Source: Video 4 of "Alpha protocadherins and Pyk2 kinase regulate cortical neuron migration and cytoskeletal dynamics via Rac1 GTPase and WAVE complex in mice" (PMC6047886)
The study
The authors introduce shRNA or expression plasmids into the embryonic mouse cortex by in utero electroporation, then examine neuron migration in brain tissue and the shape and actin-based protrusions of neurons in primary culture.

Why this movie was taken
It compares live neurons at stage 2 of early culture, when the cell body has processes with growth cones. Brains were electroporated at E15.5, cortices dissociated at E17.5 and the cells cultured for 24 h on poly-lysine/laminin. Left panel: control shRNA; right panel: Pcdhα shRNA (knockdown). One cell per panel, in greyscale; the signal is probably the co-electroporated GFP filling the cell, though the caption does not name it. Confocal, one frame per 5 min, played at 7 frames/s. The printed clock runs from 00:00 to 12:00, probably hours:minutes. Caption scale bar 40 µm, which looks large for these cells and may be wrong. Brightness differs between panels.

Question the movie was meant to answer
How do the outlines and protrusions of the cell body and processes behave over time in each cell, and do the two differ?

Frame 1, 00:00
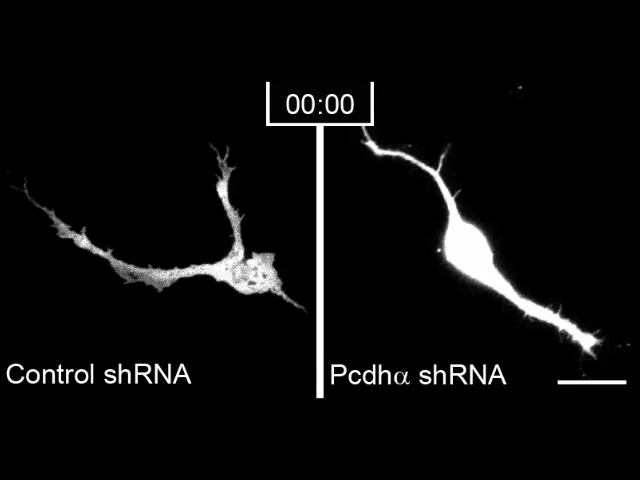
Each panel holds a young cortical neuron that is building processes but has probably not yet committed one to becoming the axon. At this stage, microtubules support the shafts while actin drives exploration at the edge: Arp2/3, activated by the WAVE complex downstream of Rac, builds branched networks that push out lamellipodia, and bundled filaments form filopodia. Adhesion to laminin lets those protrusions hold and pull. Pcdhα is a cadherin-family surface protein whose cytoplasmic tail is known to bind the WAVE complex, so knocking it down could weaken sheet-like protrusion in particular.

The control neuron already has actin-type protrusions well away from its tips. A thin, dim sheet, probably a lamellipodium, spreads from the shaft of its longest process, its cell body has an angular, uneven margin, and its shorter process ends in a forked growth cone. The knockdown neuron is a smooth spindle with two opposite processes. It still makes filopodia, clustered near the tip of one process and as fine side projections on the other, but shows no comparable sheet on its shaft or cell body. Saturation hides its interior, though it should not hide a thin sheet at its edge. One cell each, at one moment, cannot establish a difference; turnover of these edges is the test.

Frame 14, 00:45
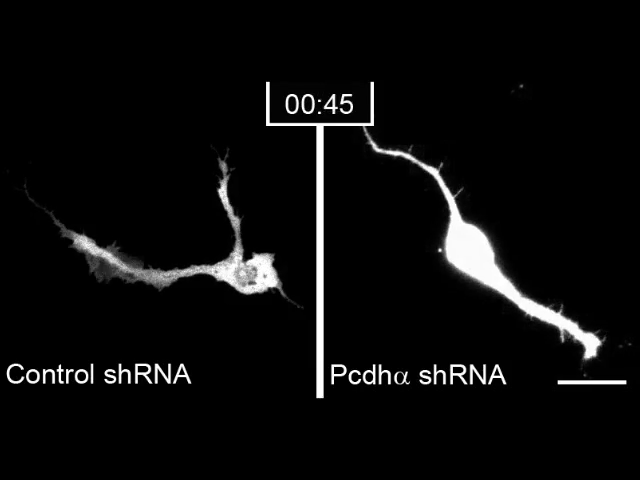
The control neuron is running a mobile zone of sheet-like protrusion along its longest process. A thin veil opens around the distal shaft by 00:15, becomes spiky by 00:30, and by 00:45 broad veils flank the shaft closer to the cell body, while the distal site has narrowed again. The veils are dim because they hold little cytoplasm, as expected of lamellipodia. Such turnover within 15 minutes fits local bursts of Rac–WAVE–Arp2/3 assembly followed by retraction. Growth-cone-like actin waves in other cultured neurons mostly travel outward; this one shifts inward, so it may be a retrograde wave or separate bursts at neighbouring sites. The process gains no obvious length.

The knockdown neuron keeps its smooth spindle, but its actin is not frozen: a long side filopodium shortens, a small swelling forms at its base by 00:30 and is gone by 00:45, and fine spikes turn over. Filopodial dynamics therefore persist without broad veils, consistent with, but not proof of, weakened WAVE-driven protrusion.

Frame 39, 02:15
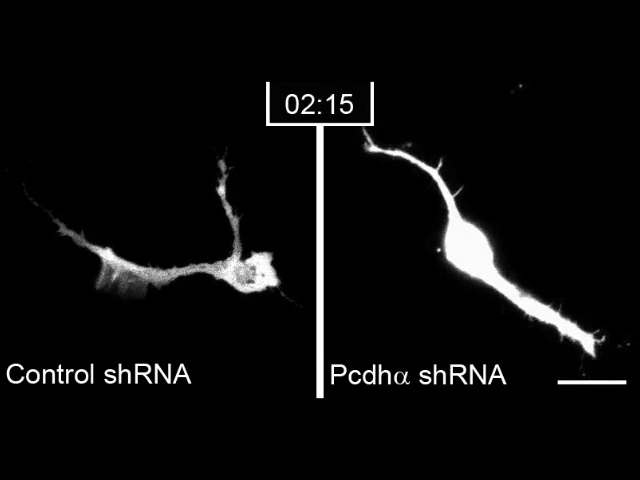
The control neuron repeats its protrusion cycle, which strengthens the retrograde-wave reading over unrelated bursts. The first veils collapse by 01:00, leaving a tapering side spike and a small veil nearer the cell body. A new veil opens distally by 01:15, spreads into a broad one-sided lamellipodium by 01:30, then shifts toward the cell body through 02:15. Its bright base shifts too, suggesting that cytoplasm gathers under the active zone. Ribs appear within the sheet from 01:30 and multiply by 02:00. In a cytoplasmic fill they mark thicker strips, probably folds or cytoplasm along actin bundles, as protrusion gives way to contraction. Branched actin assembly is probably being re-triggered distally, though the process gains no clear length.

The knockdown neuron extends a brief pointed protrusion from its thicker process at 01:45, gone by 02:00, while side filopodia turn over and its other tip widens slightly by 02:15. It can therefore still protrude, but it raises no comparable shaft veil through a full control cycle.

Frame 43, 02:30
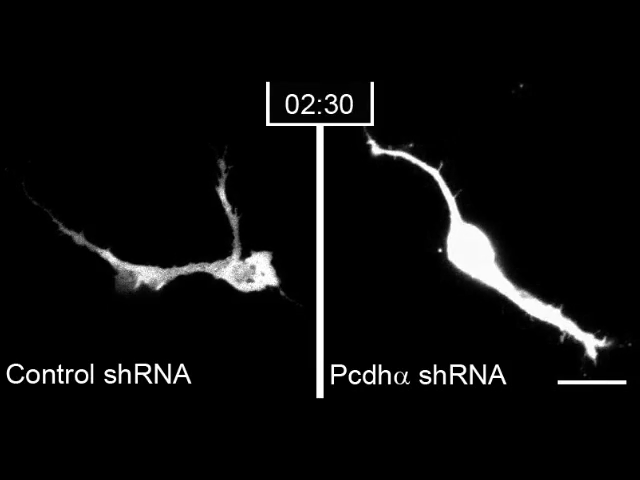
The control neuron is pulling its lamellipodium back in and continuing to shift the active zone toward the cell body. The ribbed distal part of the sheet has gone, and the shaft there has thinned. Cytoplasm now fills a thicker triangular base closer to the cell body, with two bright points separated by concave edges, while a thin veil persists just distal to it. That shape suggests the membrane is retracting between spots still held to laminin, probably as branched-actin assembly falls and actomyosin tension takes over. The surviving veil shows that retraction is patchy, although it could also be newly extended.

The knockdown neuron splays the tip of its thicker process into a small, spiky growth cone, so its actin can still reorganise at a tip. It also shows a small dim flap on that process's shaft near the cell body, possibly a minor sheet or ruffle. If so, knockdown leaves shaft protrusion reduced rather than absent, still far smaller than the control's veils.

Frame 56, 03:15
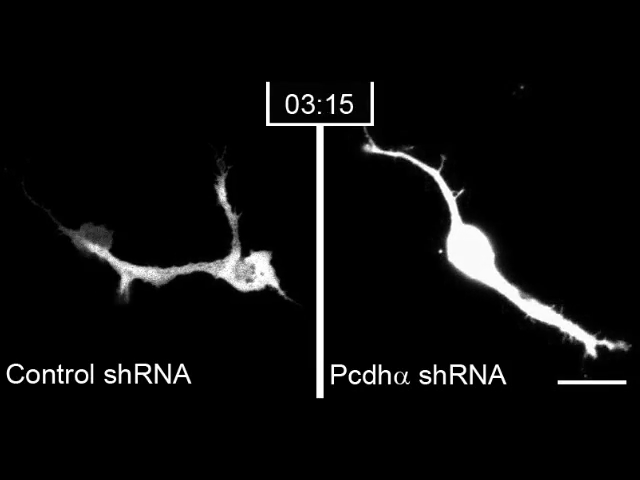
The control neuron finishes one protrusion wave and starts another. Its lamellipodium was not simply retracting at 02:30, as I suggested: by 02:45 a ribbed, fringed veil has spread again along the thickened base, so assembly and retraction were overlapping. The sheet sits closer to the cell body at 03:00, then collapses by 03:15 into a short, frayed side projection, probably held by a remaining laminin adhesion while the membrane around it withdrew.

A broad, scalloped veil has meanwhile opened farther out, on the opposite side of the shaft. Distal re-triggering therefore recurs, but at uneven intervals and on either side, which suggests a locally excitable Rac–WAVE–Arp2/3 system rather than a fixed clock or site.

The knockdown neuron lengthens and forks side filopodia on its thinner process and extends one arm of its splayed opposite tip. Its linear protrusions and tip outgrowth thus persist, while its shaft still raises no broad veil.

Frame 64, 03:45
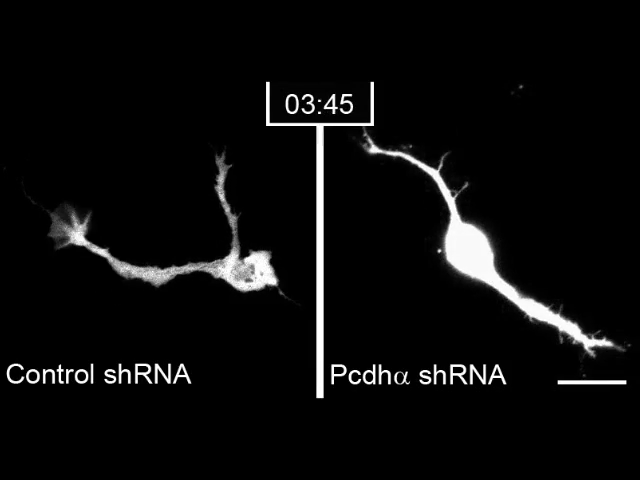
The control neuron sends its new lamellipodium outward, toward the tip of its longest process, so the inward movement I emphasised earlier is not a fixed rule. The one-sided veil widens distally by 03:30 and develops thin and thick sectors. By 03:45 its inner part has withdrawn, while the sheet fans out around a cytoplasm-rich hub with radiating spikes, much like a growth cone. The shaft just behind has narrowed. Distal branched-actin assembly coupled to contraction at the rear probably drives this shift. The spikes may be bundle-supported strips or sheet remnants still adhering to laminin. Because the thin distal strand already lay ahead, the fan does not establish net lengthening.

The old side projection thins to a thread, then disappears, consistent with loss of its last adhesion.

The knockdown neuron lengthens its side filopodia, but its splayed tip narrows and the small dim shaft flap fades. It keeps remodelling fine protrusions without building a comparable fan.

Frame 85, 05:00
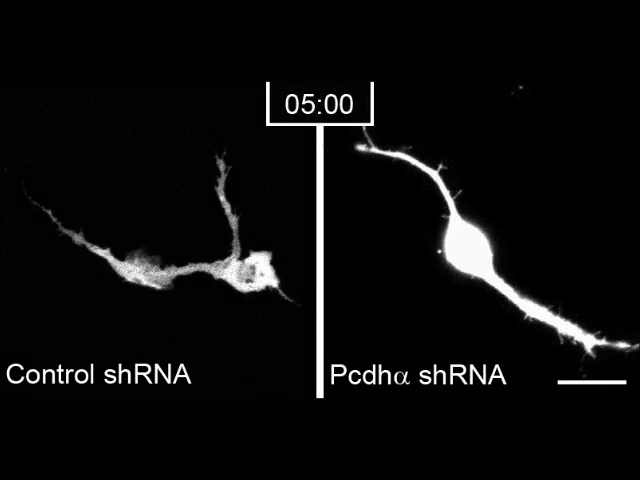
The control neuron completes another lamellipodial cycle, then relays protrusion back toward the cell body. Its fan becomes a smooth one-sided veil by 04:00, folds into thick ridges by 04:15 and collapses into a compact, cytoplasm-rich knob by 04:30. Ridging just before collapse suggests that the sheet loses adhesion and ruffles back, probably under actomyosin tension. The knob disperses as a small spiky veil opens on the opposite side, slightly closer to the cell body, at 04:45. By 05:00 that site is quiet and a broader veil rises from the shaft swelling, closer still. These ordered steps fit an inward-moving wave, though separate bursts would look similar. The fan was thus passing growth-cone-like activity, not a settled growth cone. The strand ahead fills with cytoplasm but barely lengthens.

The knockdown neuron bursts into filopodia at 04:15: branched ones splay from its thicker process, small spikes appear beside the cell body and a second prong opens at the thicker tip. Most shorten by 04:30. A slender, briefly bulbous arm meanwhile reaches the panel edge, and the other tip extends slightly. Its actin can thus protrude at many sites at once, yet still raises no broad shaft veil.

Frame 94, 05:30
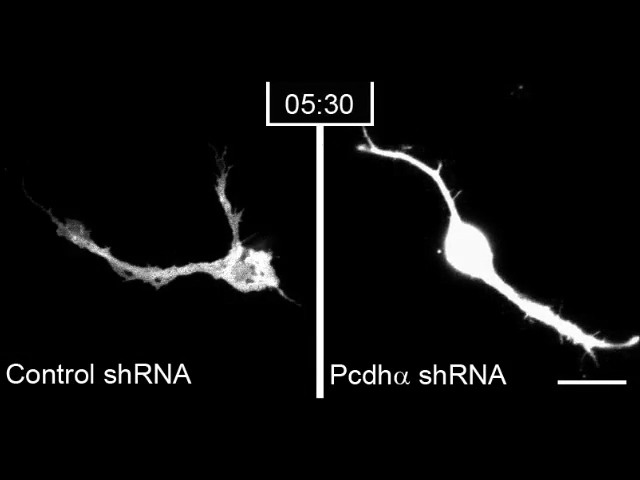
The control neuron moves its inner protrusion onto the cell body while a second zone opens on the distal shaft. The inner lamellipodium collapses by 05:15, leaving a tapering spike closer to the cell body above a cytoplasm-rich base, much as the first wave did at 01:00. By 05:30 the spike is gone and a dim, broad veil with one straight spike rises from the cell body beside the base of the shorter process. The sequence from swelling to inner shaft to cell body fits one inward-travelling wave of branched-actin assembly, though separate bursts would look similar. Other cortical neurons do form Arp2/3-dependent actin waves around the cell body (PMC13538037). A smaller veil spreads along one side of the distal shaft from 05:15, so two sites can be active together. The old swelling flattens, with small gaps along one margin, probably where sheet remnants stay attached to laminin.

The knockdown neuron remodels the slender arm at its thicker process, which becomes smoother and curves at the end by 05:30, when a narrow second prong also reappears at that tip. Its side filopodia change little, its cell body stays smooth and no broad veil forms.

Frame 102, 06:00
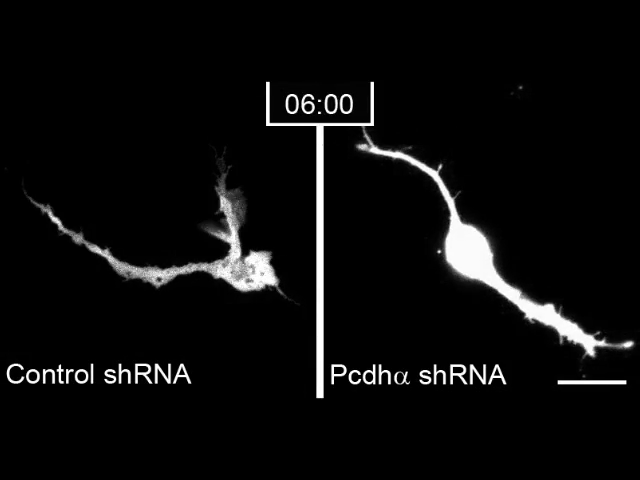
The control neuron carries protrusion from its cell body out onto its shorter process, so lamellipodia are not a privilege of the longest one. The cell-body veil is gone by 05:45, when the base of the shorter process and a spiky stretch farther out brighten. By 06:00 a broad veil flanks that shaft and a wedge-shaped fan projects from the opposite side, nearer the cell body. Cytoplasm therefore gathers there before the sheets spread. The order, cell body then shaft, fits an outward-moving wave, the usual direction in rat hippocampal neurons (PMC5741660). The fan's soft edge suggests a ruffle partly lifted off the laminin. The distal veil on the long process collapses to short spikes by 05:45, and cytoplasm then fills the beaded strand toward the tip without clear lengthening. Sheets now occupy one process only, as expected if one travelling zone dominates or if processes share limited Rac, WAVE or actin; coincidence remains possible.

The knockdown neuron slightly withdraws and straightens its slender arm, and the adjoining shaft becomes knobbier with short, blunt protrusions. These show that its shaft edge is still active, but they remain far smaller than the control's sheets.

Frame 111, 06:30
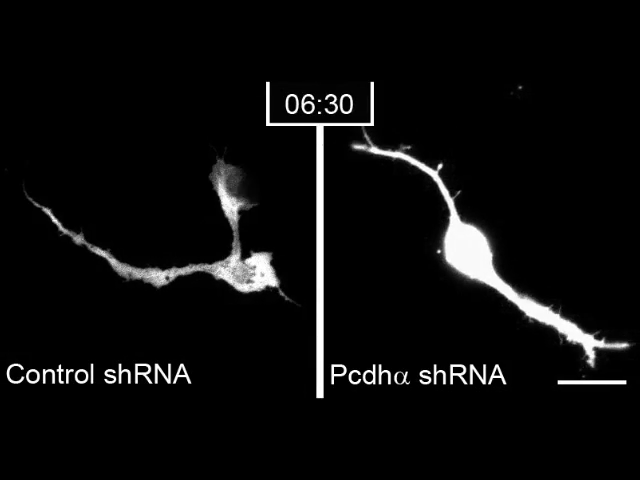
The control neuron sends a growth-cone-like wave outward along its shorter process and, this time, it reaches the tip. The inner wedge-shaped fan is gone by 06:15, while the veil enlarges into a broad one-sided lamellipodium crossed by a single rib, probably a fold or bundle-supported strip. By 06:30 the sheet surrounds the formerly thin terminal strand, leaving a tapering remnant at its rear. Cytoplasm fills the distal shaft as the shaft behind narrows, which suggests branched-actin assembly at the front coupled to rear contraction. In rat hippocampal neurons a tip often pulls back to meet the wave and then re-advances (PMC5741660); here the terminal filopodia neither clearly retract nor advance. The long process raises no sheet, as competition for shared Rac, WAVE or actin, or a single travelling wave, would predict.

The knockdown neuron smooths the blunt shaft protrusions to short spikes and re-extends a second arm, still a short stub, at its thicker tip. This tip has raised and lost such a prong before, so it probes that direction repeatedly. Its outgrowth again stays narrow and mostly terminal.

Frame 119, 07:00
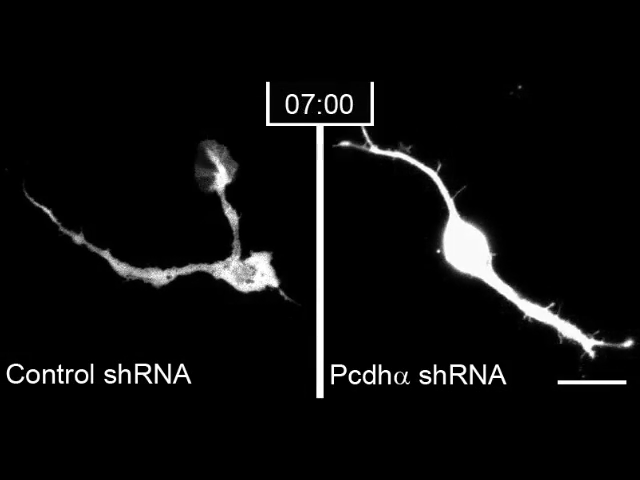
The control neuron turns the wave that reached its shorter process into a terminal growth cone, and the tip advances slightly. By 06:45 the earlier one-sided sheet has folded into bright ridges and spikes while a new veil opens on the opposite side. By 07:00 a rounded lamellipodium surrounds the tip, but its edge passes the former terminal filopodia by only a small fraction of a cell-body width. The larger change is in cytoplasm: a thick core has pushed into the once-thin terminal strand, resembling the central domain of a growth cone, which microtubules typically enter, though they are not visible here. The shaft behind has narrowed, leaving a small swelling. Supply of the tip by the wave is thus clearer than elongation, in line with rat hippocampal neurons, where waves restore growth-cone size without boosting net outgrowth (PMC5741660). The long process raises no sheet.

The knockdown neuron extends its thinner process as a slender, tapering tip with a small bulb, and lengthens a side filopodium near the cell body. At the opposite end one fork arm shortens while the other thins behind a terminal bulb. It therefore still elongates, but without a broad lamellipodium.

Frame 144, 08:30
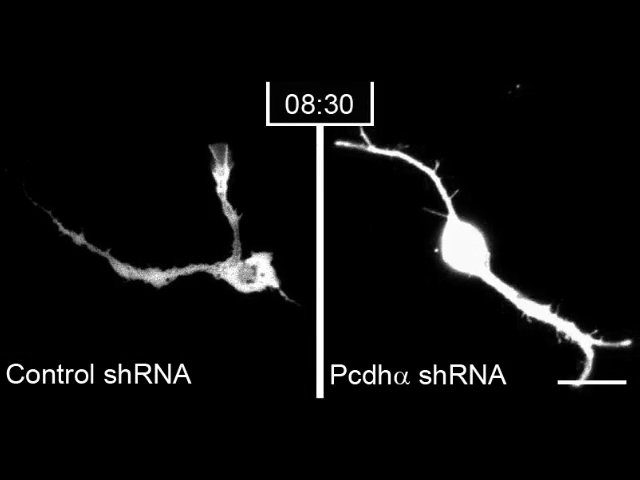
The control neuron keeps its growth cone at the tip of the shorter process but rebuilds its lamellipodium repeatedly without a lasting advance. The rounded sheet folds and shrinks to a small fan with a side spike by 07:30, and cytoplasm packs behind it. A veil spreads along one side by 07:45 and is ribbed by 08:00. It collapses to a narrow paddle by 08:15, then reopens as a wedge between two thick edges, probably folds or bundle-supported margins. The leading edge touches the panel edge at 07:15 and 07:45, so its furthest reach is hidden, but it falls back each time to about its 07:00 position or behind it. Branched-actin assembly is probably balanced by retrograde flow and contraction. The long process remains without veils, and its terminal strand thins as cytoplasm leaves it.

The knockdown neuron grows the second arm of its fork. A faint, thin extension appears by 07:15, then thickens and lengthens into a curved branch, suggesting that cytoplasm, and probably microtubules, follow an exploratory protrusion. The opposite tip shortens and re-extends, while a fine filopodium emerges beside the cell body. Broad veils are therefore not needed for sustained outgrowth here.

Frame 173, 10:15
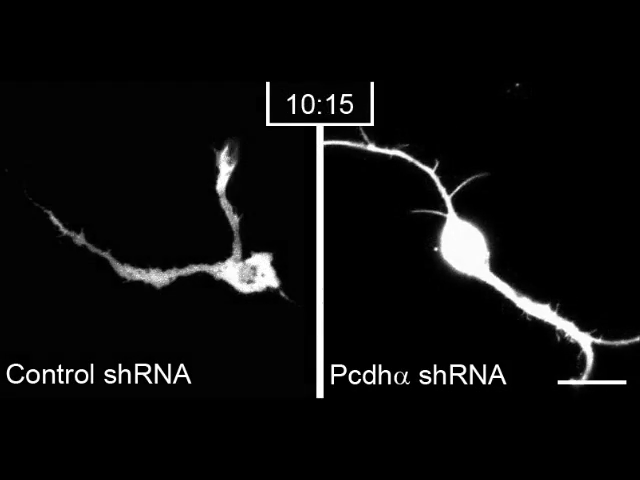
The control neuron keeps reassembling the lamellipodium at its shorter process's tip, with no lasting advance. The growth cone fans out by 08:45, folds to a narrow tip by 09:00 and reopens by 09:15. By 09:30 it has flipped into a smooth, dim veil on the opposite side. Its frayed front touches the panel edge at 09:45, and by 10:15 only a forked tip with a small web remains. Branched-actin assembly thus still moves around the tip, probably offset by retrograde flow and folding. Sheet activity shrinks at times but never leaves this tip, and the long process raises no veil, so one dominant protrusive zone, or competition for shared Rac, WAVE or actin, remains possible.

The knockdown neuron retracts its thinner process slightly by 09:00, then extends it to the panel edge by 09:45. Two filopodia near the cell body lengthen, one into a long curved thread. In fibroblasts, losing Arp2/3 raises formin levels and filopodia (PMC7882613), so low WAVE activity could favour such bundles, but that is a guess here. Both fork arms reach the panel edge and fluctuate there, so their net growth is uncertain.

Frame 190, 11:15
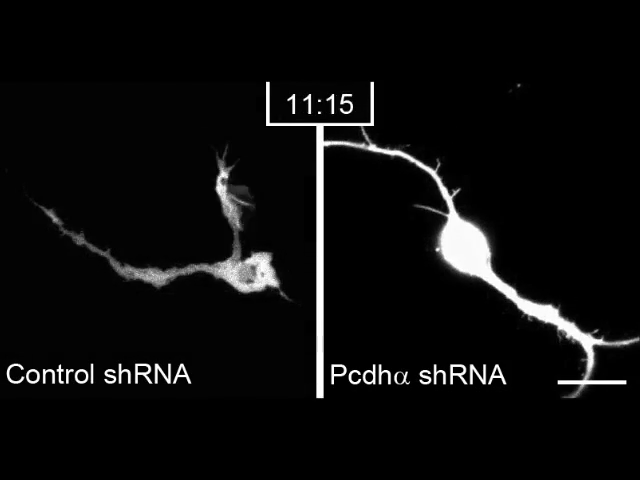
The control neuron keeps its shorter process's growth cone turning over, then shifts its lamellipodial activity back onto the shaft. A veil reopens on one side of the tip by 10:30, fans forward with ribs by 10:45 and splits into two lobes by 11:00. By 11:15 those lobes are gone, leaving terminal filopodia, while a dim, ribbed veil projects from the opposite side of a thickened distal shaft. Branched-actin assembly has probably restarted behind the tip, with cytoplasm gathering beneath it; a backward-moving wave would look similar. The tip gains no lasting length, so protrusion again serves exploration more than growth. The long process stays without broad veils.

The knockdown neuron bends its long curved filopodium into a loop, then shrinks it to a short forked stub by 11:15. This suggests a bundle poorly anchored to laminin, buckling as it is withdrawn. Its thicker process raises a blunt bump by 11:00, and the fork arm that had pulled back at 10:15 re-extends to the panel edge by 10:30. Protrusion continues, but without broad veils.

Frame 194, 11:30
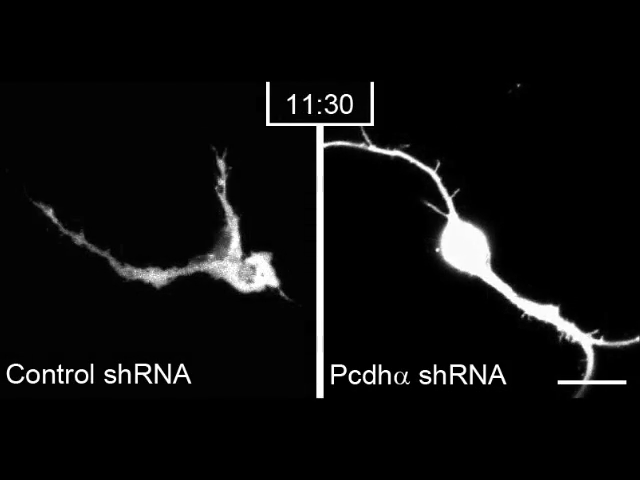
The control neuron now moves its protrusive zone to the base of the shorter process. The ribbed distal veil is gone within 15 minutes, and the shaft there has thinned, leaving a small gap near the tip that is probably enclosed by sheet remnants. The formerly narrow base has filled with cytoplasm, and a dim lamellipodium spreads across the angle between the two processes, with a low veil continuing along the start of the long process. This favours the backward-moving wave I offered as an alternative at 11:15, although a separate burst of branched-actin assembly at the base would look similar. The long process is therefore no longer veil-free near the cell body, though its outer part stays quiet. The tip holds its position while losing cytoplasm, so its adhesions probably persist.

The knockdown neuron shortens the filopodium beside its cell body, and the bump on its thicker process sharpens into a point. Its fork barely changes, and no broad veil appears.

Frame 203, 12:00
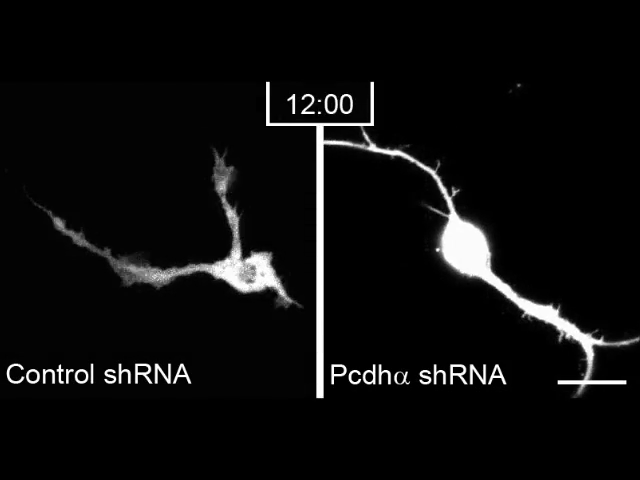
The control neuron withdraws the lamellipodium at the base of its shorter process and raises protrusions at three separate sites. By 11:45 the basal veil has pulled back into a concave, cytoplasm-rich corner, probably under actomyosin tension, while the shorter process's tip reopens as a spiky growth cone. By 12:00 that tip carries a dim web and a broad veil flanks the swelling on the long process, which could be the basal wave continuing outward or a new burst. The fine process on the far side of the cell body fills with cytoplasm from 11:45 and opens a small fan near its end, though its tip lies about where it began the movie, so this is refilling rather than growth. Activity on three processes shows that protrusion is not confined to one site, and both local Rac–WAVE–Arp2/3 triggering and a wave splitting at the cell body would fit. The long process had not permanently lost its capacity for shaft veils.

The knockdown neuron forks a small side filopodium, and its shaft bump shrinks beneath short spikes, still without a broad veil. The contrast persists through the movie's end and fits reduced WAVE-driven protrusion, but one cell each cannot establish it.

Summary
These young cortical neurons explore laminin with actin protrusions. Branched networks, probably driven by Rac–WAVE–Arp2/3, spread lamellipodia, while bundled filaments support filopodia. Adhesion and contraction decide what is held or withdrawn.

The control neuron passes a protrusive zone along itself. Veils on its long process shift toward the cell body until 03:15, outward by 04:00, then inward again through the swelling at 05:00 and inner shaft at 05:15 to the cell body at 05:30. The zone continues onto the shorter process at 06:00 and builds a growth cone by 07:00, which fans and collapses until activity moves back to the shaft and base at 11:15–11:30. By 12:00 three processes are protruding. Neither main process is clearly longer at the end.

The knockdown neuron keeps a smooth spindle and turns over filopodia throughout. Its thicker tip raises a second prong briefly at 04:15, 05:30 and 06:30, then keeps it as an arm from 07:15. Its thinner process reaches the panel edge by 09:45.

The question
The movie answers partly: these two cells clearly differ, but one cell each cannot establish the effect of knockdown. Between successive images the control neuron changes about 18% of its outline area, by opening and folding broad sheets on shafts, tips and cell body. The knockdown neuron changes about 9%, through filopodia, tip splays, blunt bumps and slender arms, with only a small possible shaft flap around 02:15–03:30. The paper's movie of stage 1 cells shows the same contrast: a control cell ruffling around its cell body beside a nearly still, spiky knockdown cell. Both fit weakened WAVE-driven protrusion. Losing Pcdhα could act through its WAVE-binding tail, or by freeing Pyk2 to inhibit Rac1 (PMC7811963); neither is shown, and there is no rescue here. Rates are uncertain: the clock advances 15 minutes per image, but the caption says 5.

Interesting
1. Sheet activity and outgrowth separate. The knockdown neuron extends narrow arms, while the control's small advance at 07:00 does not last. Broad lamellipodia may favour exploration. Alternatively, the knockdown cell may be further polarised, since established axons can grow without Arp2/3 (PMC13538037). Confidence is low, because both cells touch panel edges. Test: track whole arbors in stage-matched cells, with shRNA-resistant Pcdhα rescue and Arp2/3 inhibition.

2. Control sheets mostly occupy one process at a time: long until 05:15, shorter from 06:00 to 11:15, with cell-body activity at the handover. This suggests a wave that crosses the cell body, although separate bursts or shared supply remain possible, and 05:15–05:30 and 12:00 show several active sites. Test: image F-actin and a Rac biosensor every minute, then block Arp2/3 locally at the cell body.

3. Cytoplasm gathers under moving veils as the shaft behind narrows (03:45, 06:30), suggesting coupled frontal assembly and rear contraction. I am moderately sure of the redistribution, less of the cause. Test: image myosin II and microtubules with a volume marker, with and without blebbistatin.

